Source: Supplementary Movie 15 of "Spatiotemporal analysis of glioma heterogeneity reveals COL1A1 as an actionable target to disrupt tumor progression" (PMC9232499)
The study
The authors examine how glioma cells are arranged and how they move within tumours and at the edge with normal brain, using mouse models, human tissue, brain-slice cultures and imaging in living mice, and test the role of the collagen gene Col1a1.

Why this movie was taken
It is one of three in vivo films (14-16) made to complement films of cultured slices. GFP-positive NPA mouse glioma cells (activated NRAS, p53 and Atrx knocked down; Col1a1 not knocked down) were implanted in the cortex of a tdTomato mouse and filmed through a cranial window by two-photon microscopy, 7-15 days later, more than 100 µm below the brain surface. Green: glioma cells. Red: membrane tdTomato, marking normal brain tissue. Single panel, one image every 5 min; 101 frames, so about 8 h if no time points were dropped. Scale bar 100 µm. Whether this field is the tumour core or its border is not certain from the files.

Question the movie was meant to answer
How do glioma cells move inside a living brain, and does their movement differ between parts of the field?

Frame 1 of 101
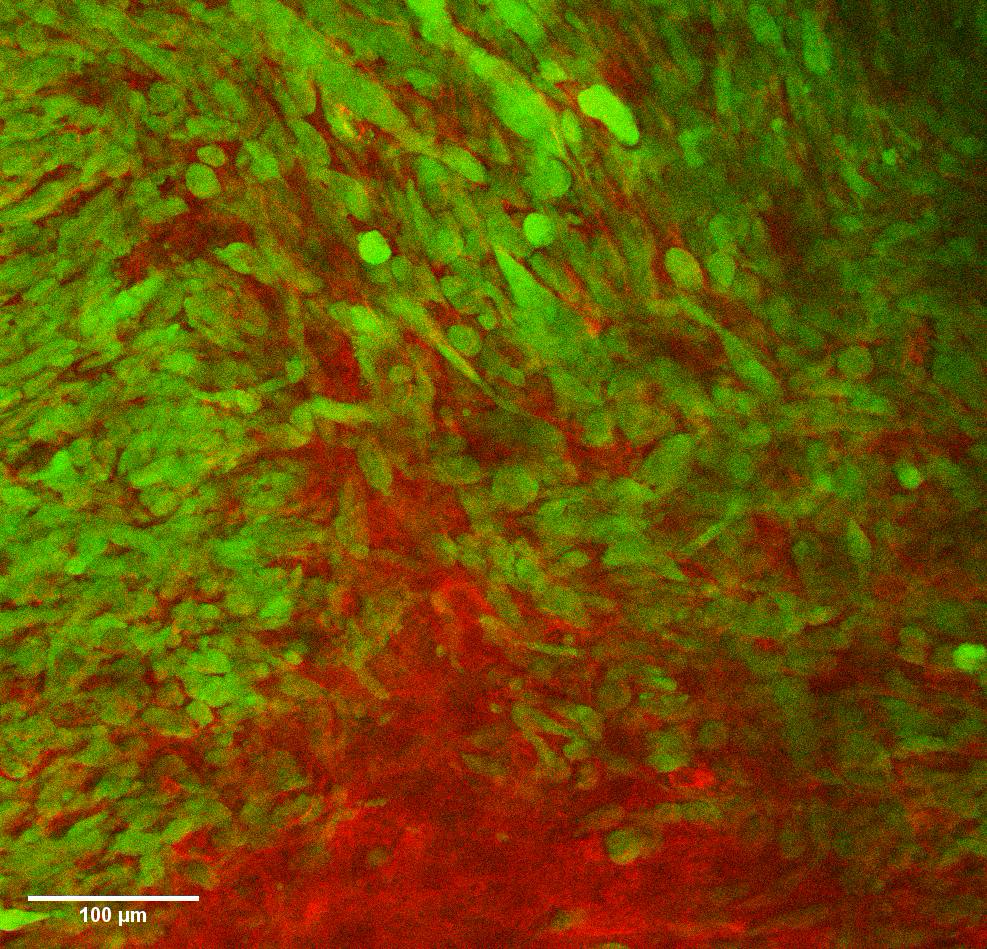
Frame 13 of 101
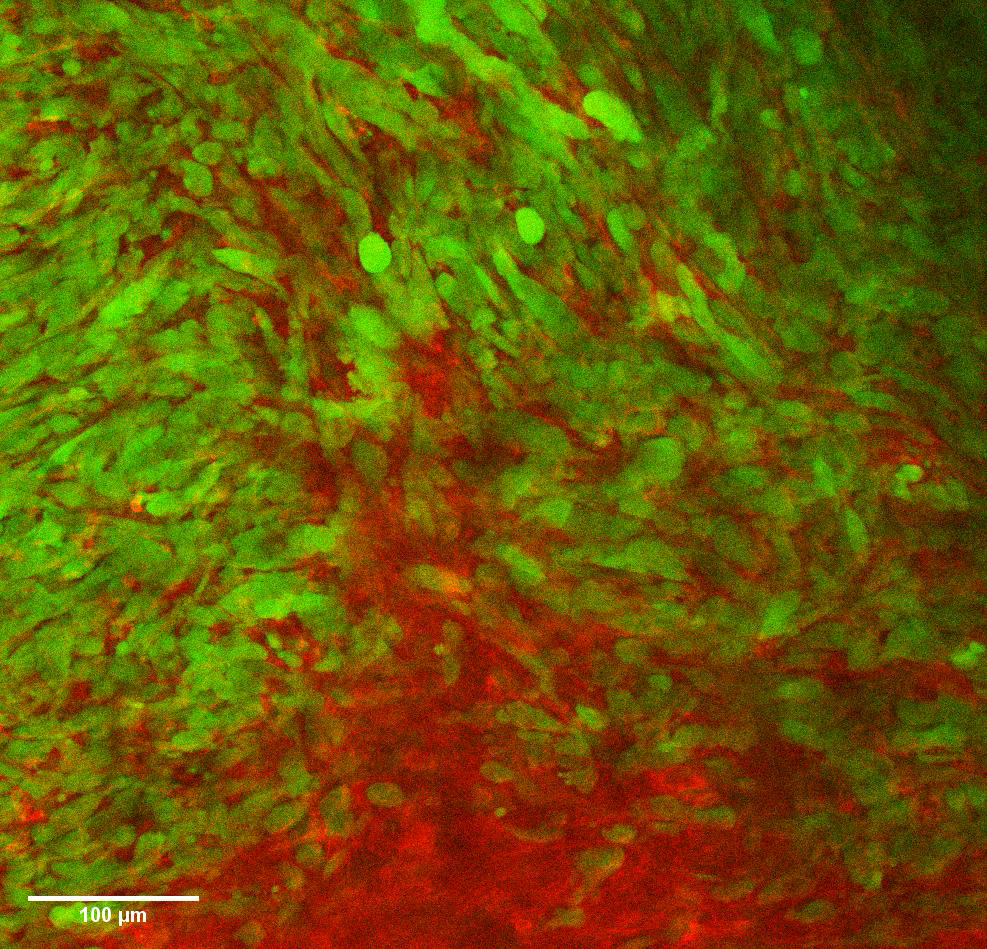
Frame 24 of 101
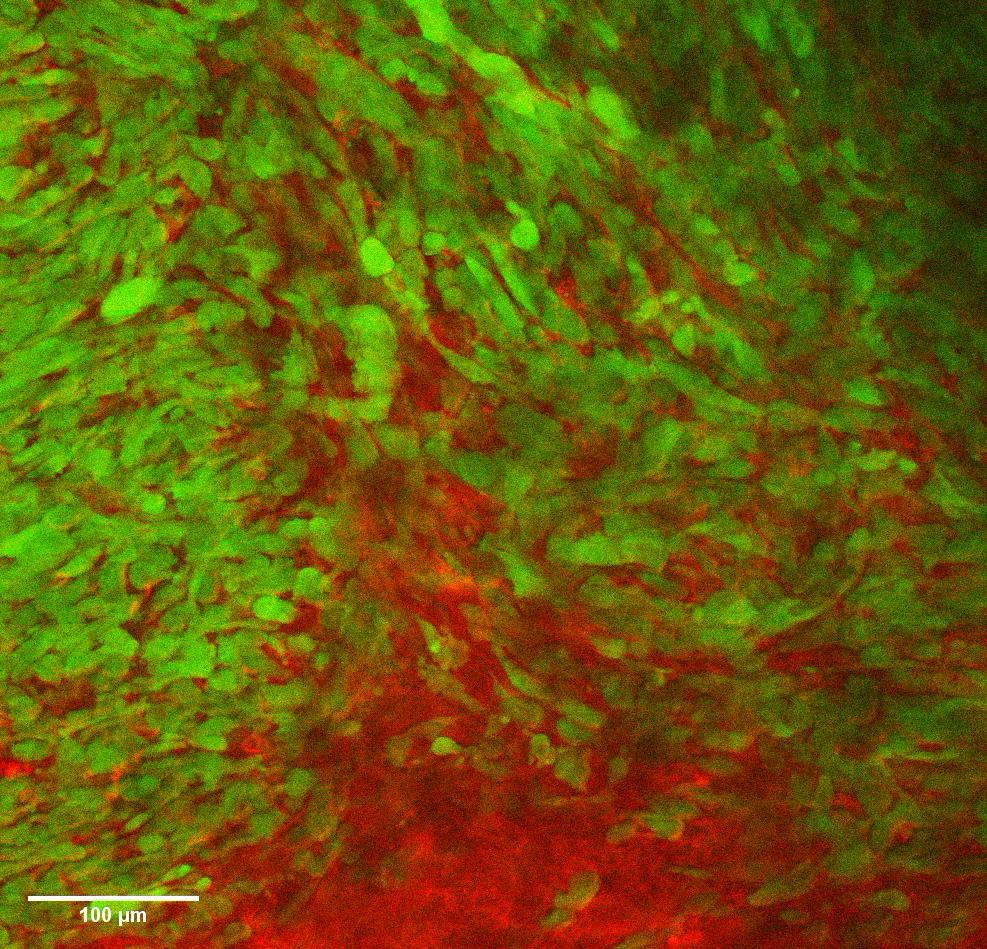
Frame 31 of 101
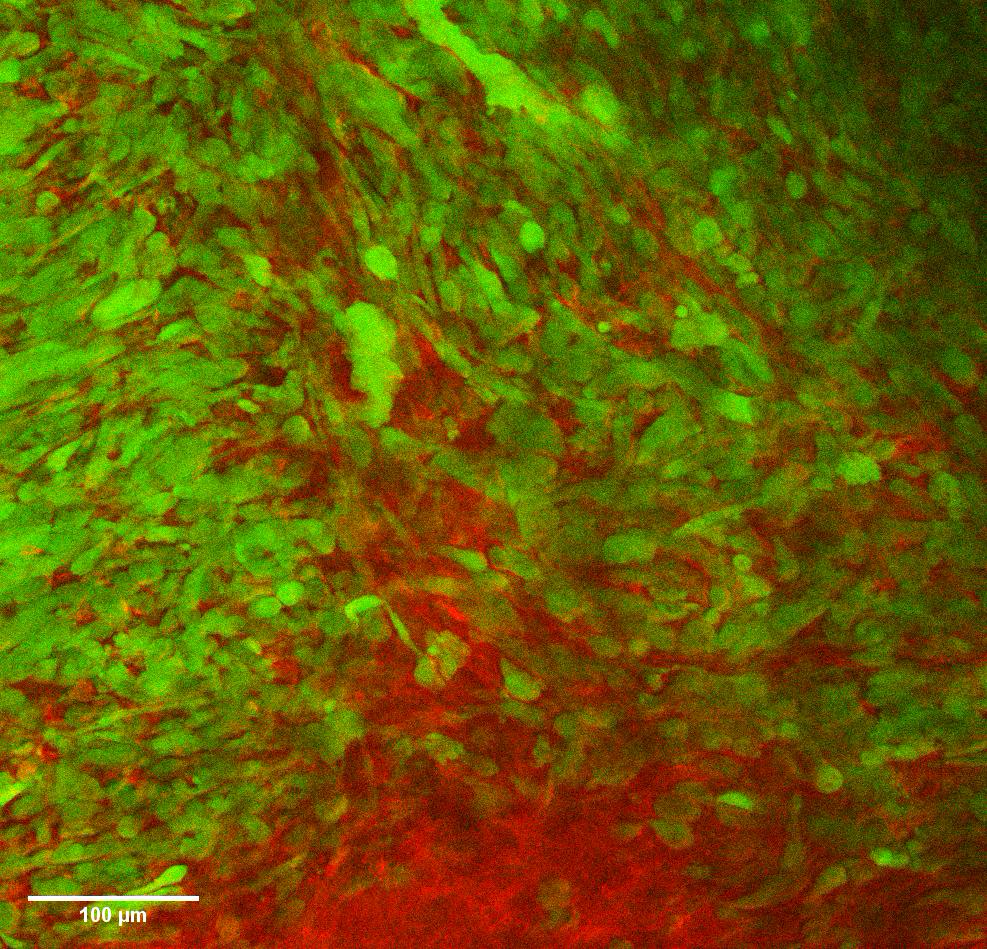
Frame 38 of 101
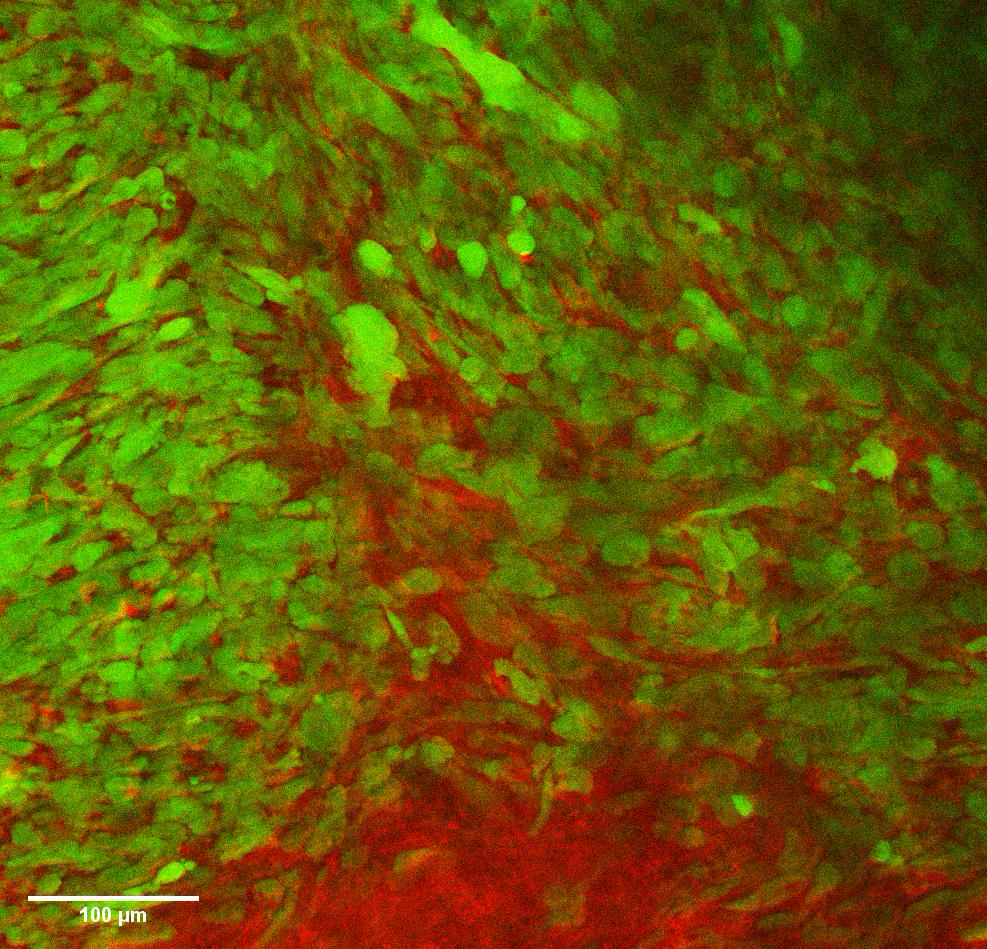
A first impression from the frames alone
Host wedge sits where differently oriented glioma domains meet, beside an arch of flank cells: possible nematic defects. Frames: flank cells rise toward the border, and seams arch over and turn down toward the wedge (clearest in frames 78-95). Oblique-domain cells slope the other way, and cells beyond the wedge lie nearly across. The host-rich wedge fills the space where these axes converge, and the arch encloses rounder profiles. The notes describe separate axes but not this geometry. Knowledge: in cultured sheets of aligned neural progenitors, cells gather at comet-like +1/2 defects and are depleted at three-armed -1/2 defects. Inference: surviving host tissue might persist because it occupies a glioma-poor orientation defect, while the arch acts as a +1/2-like region. Pre-existing anatomy imposing both the wedge and the axes is an equal alternative.

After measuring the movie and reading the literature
Host wedge sits on a bend, not defect
In one living mouse brain tumour, surviving normal tissue sits where differently angled streams of tumour cells meet; the cells bend smoothly round it, and the wedge was already there, at its fullest, before any alignment defect could be detected in it.

What set the stream axes, and what keeps the host tissue, could not be tested: the film is one plane, one field, without fibre or vessel labels.

Glioma cells here form aligned streams. The first reader saw host tissue where differently oriented streams meet, beside an arch of cells, and proposed half-integer orientation defects at both.

The streams are real. The flank rises at about 20 degrees, the oblique domain falls at about 50, and cells beyond the wedge lie nearly flat, in 10 of 10 windows. The source paper plots the border and the two main axes in Supplementary Fig. S35D.

The charge is not. A winding measurement that recovers synthetic defects gave zero round the arch in 19 of 20 green and red windows and round the mid-wedge in 20 of 20. Other smoothing gave occasional half charges, 3 and 9 of 102. The arch is a bend.

Two neutral pairs of defects do occur. One lies above the arch in glioma-dense tissue, in 5 of 5 green windows after frame 51 and 0 of 5 before, and survives rotation and frame halves. I first read this as a pair being born. The red channel argues against a firm onset: it shows a pair near the same place in frames 11-40. The other pair lies in or near the wedge base in 5 of 10 windows of each channel, and 9 of 10 of its green points are host-rich. That counts towards the reader's idea. But the wedge is fullest in frames 1-30, when neither channel shows a defect in it, and the +1/2 point there is as host-rich as the -1/2. Overall 9 of 21 green points lie above the host median.

Five other films give no support: movies 14 and 16 had no defects, border slices no host preference, and the knockdown film was unreadable.

The most economical account, an inference, is that host tissue remains in a gap between oncostreams. Its fraction falls from 0.67 to 0.58, though changes in signal may contribute.

Defects in glioma are already described. PMC12247727 reports them in fixed mouse and human tumours, with trefoils mainly where streams meet, and pairs annihilating or staying stable in culture. What is left as new is modest: such a pair persisting for hours in one live tumour. Whether it formed there or entered the focal plane needs a time-lapse z-stack.

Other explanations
1. Host persists because of a glioma-poor -1/2 defect (reader): about 10%, raised after a check because the base pair recurs in host tissue. Against: wedge precedes the pair, the +1/2 there is equally host-rich, the other -1/2 is glioma-rich, net charge 0.
2. Arch is a +1/2 comet: about 4%. Against: arch loop 0 in 19 of 20 windows, and the one exception is -1/2.
3. Anatomy (vessels, tracts) sets axes and wedge: about 50% as a contributor to the best explanation; untested.
4. Upper-left pair is a 3D texture moving through the optical plane, or was there before green resolved it: about 60%. For: red shows it in frames 11-40; green brightness there rises 100 to 133 (flank 132 to 144), so new cells enter view; appearance changes. Against: local frame-to-frame correlation shows no special break (lowest 0.42 at frame 46; flank lowest 0.41), which rules out only an abrupt jump.
5. Grid, scan or noise artefact for the upper-left pair: under 10%.

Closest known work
Nearest, opened: PMC12247727, a preprint including source-paper authors. Same: +/-1/2 defects and disclinations in mouse (NPA, NPD) and human glioma; trefoil -1/2 forms mainly where two or more oncostreams meet; pairs annihilate or stay stable in live 2D culture; density lower at -1/2 (11%) and +1/2 (7%). Differs: in vivo tumours are fixed, time-lapse is culture; no host-remnant link in the parts read. Left as new: only that defect pairs are seen over hours in a live tumour.
PMC9232499 (source, opened): streams and zones, no defects found.
PMC11095212 (keyword passages): oncostream formation in culture.
PMC7244185 (abstract opening): model of elongated cells forming streams.
PMC6818150 (abstract opening): glioma routes in slices, relevant to anatomy.
The neural-progenitor paper was searched for and not found; recalled only.

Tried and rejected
Birth of the upper-left pair at about frame 50: held in green, rejected as a firm claim by red frames 11-40. Host fraction against defect position: 9 of 21 points above median, no preference, but the two pairs differ strongly. Host against orientation gradient: weak. Local focus jump in the pair zone: none seen. Net flow by image correlation: common leftward shift of about 0.1-3 µm/h, including drift; no downward flow of the vertical bundle resolved. The measure recovers an imposed 2 px shift in 10 of 10 noisy copies, but opposed streams cancel, so this does not exclude motion. A check gave no output and was rerun as a check. Movie 17 defects not used. Red may contain green bleed-through, so it is not fully independent. p values come from one field and are descriptive.

